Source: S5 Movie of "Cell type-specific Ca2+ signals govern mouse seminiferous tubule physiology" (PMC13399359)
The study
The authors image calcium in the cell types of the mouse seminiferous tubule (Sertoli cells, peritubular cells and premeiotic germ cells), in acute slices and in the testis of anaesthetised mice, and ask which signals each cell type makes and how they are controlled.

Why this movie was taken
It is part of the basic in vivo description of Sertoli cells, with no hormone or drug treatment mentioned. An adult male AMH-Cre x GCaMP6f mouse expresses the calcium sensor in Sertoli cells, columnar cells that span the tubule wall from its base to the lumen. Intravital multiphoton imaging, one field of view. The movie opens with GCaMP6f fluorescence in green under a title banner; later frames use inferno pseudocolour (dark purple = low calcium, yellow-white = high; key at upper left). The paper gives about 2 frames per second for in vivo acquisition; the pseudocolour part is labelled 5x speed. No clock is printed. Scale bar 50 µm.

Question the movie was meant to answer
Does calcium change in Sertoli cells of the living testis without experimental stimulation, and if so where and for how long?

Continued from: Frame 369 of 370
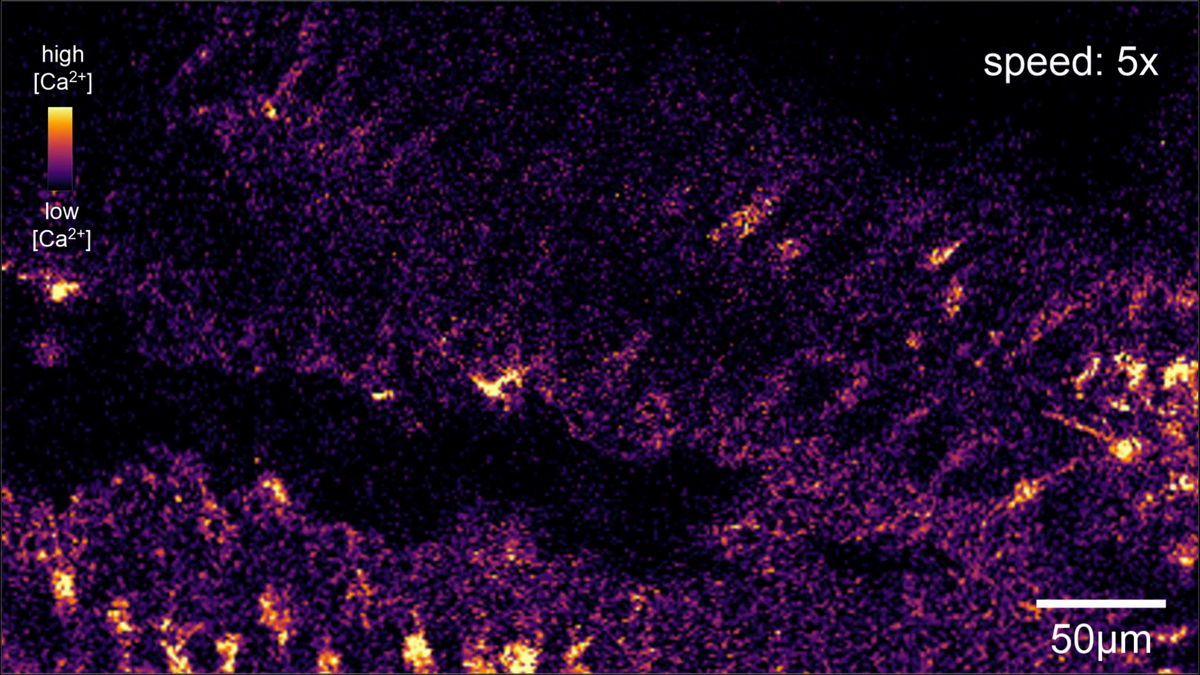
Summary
Sertoli cells span the tubule wall and wrap thin cytoplasmic sheets around germ cells. Local calcium rises in these sheets could adjust junctions, cytoskeleton or secretion without engaging the whole cell, though the movie shows no such output.

The early part is a held image and a dissolve, so calcium dynamics can be read only from about frame 211, roughly 80 s at the assumed 2 frames per second. In that time adluminal processes on both borders of one lumen produced more than a hundred brief signals, mostly 15 to 40 µm across, while most Sertoli cytoplasm stayed dim. A scalloped signal at frame 218 cleared by 222, and another, ignited at 252, cleared by 257. Activity clustered, then lapsed into near-lulls (frames 238, 314, 322, 346), and some sites fired again seconds later.

Two slower changes probably come from tissue movement. Between about frames 280 and 350 a two-lobed lower-border patch brightened and faded while deep sites in the same epithelium did the reverse, and that wall shifted by 2 to 4 µm. Tubules of living mouse testis are known to contract spontaneously and to move passively when neighbours contract (PMC7840184); the cause here is not shown.

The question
Yes: calcium changes in Sertoli cells of the living testis without added stimulus, through complete local rises and falls at frames 215–222, 221–225, 252–257 and 297–303, for example, too fast and local for the tissue drift.

Where: nearly all brief signals (125 of 129 counted) were centred within 25 µm of the lumen, typically about 7 µm from it, though some reached 30 to 40 µm inward. No basal transient was clear. Steady deep brightness cannot be classified, because slow calcium elevation, more sensor and autofluorescence would look alike over 80 s.

How long: typically about 2 s, and 3 s or less in nine of ten, assuming one frame per acquisition. A sustained adluminal elevation is not established. One field in one anaesthetised animal cannot show how general the pattern is.

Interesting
The neighbouring tubule showed no comparable signals at its own lumen border. Its stage of spermatogenesis may differ, but its fluorescence is also dimmer, so I am only moderately confident in a biological difference. Imaging several tubules and then staging them would test it.

Some signals progress from lumen toward base, as at frames 239–243 and 337–342, and in separate steps at 300–304 (an apparent 15–20 µm/s). This could be regenerative store release starting at the apical tip. I am moderately sure of the direction, less sure that one cell is involved. Faster imaging of sparsely labelled Sertoli cells, with store release blocked in slices, would test it.

Rings and arches surround dark profiles, and nearby sites fire again within about 2 to 15 s. Germ cells or residual bodies might locally trigger the sheet enclosing them. The shapes are clear, the trigger is a guess. A second germ-cell label, staged tubules and germ-cell-depleted testes would show whether sites follow particular cells.

Another recording from this study (S6 Movie) shows trunk and basal patches staying bright far longer in the same genotype, so some deep sites here could be slow calcium signals. A calcium-insensitive reference dye, volumetric imaging and sensor-negative littermates would separate calcium from focus and autofluorescence.

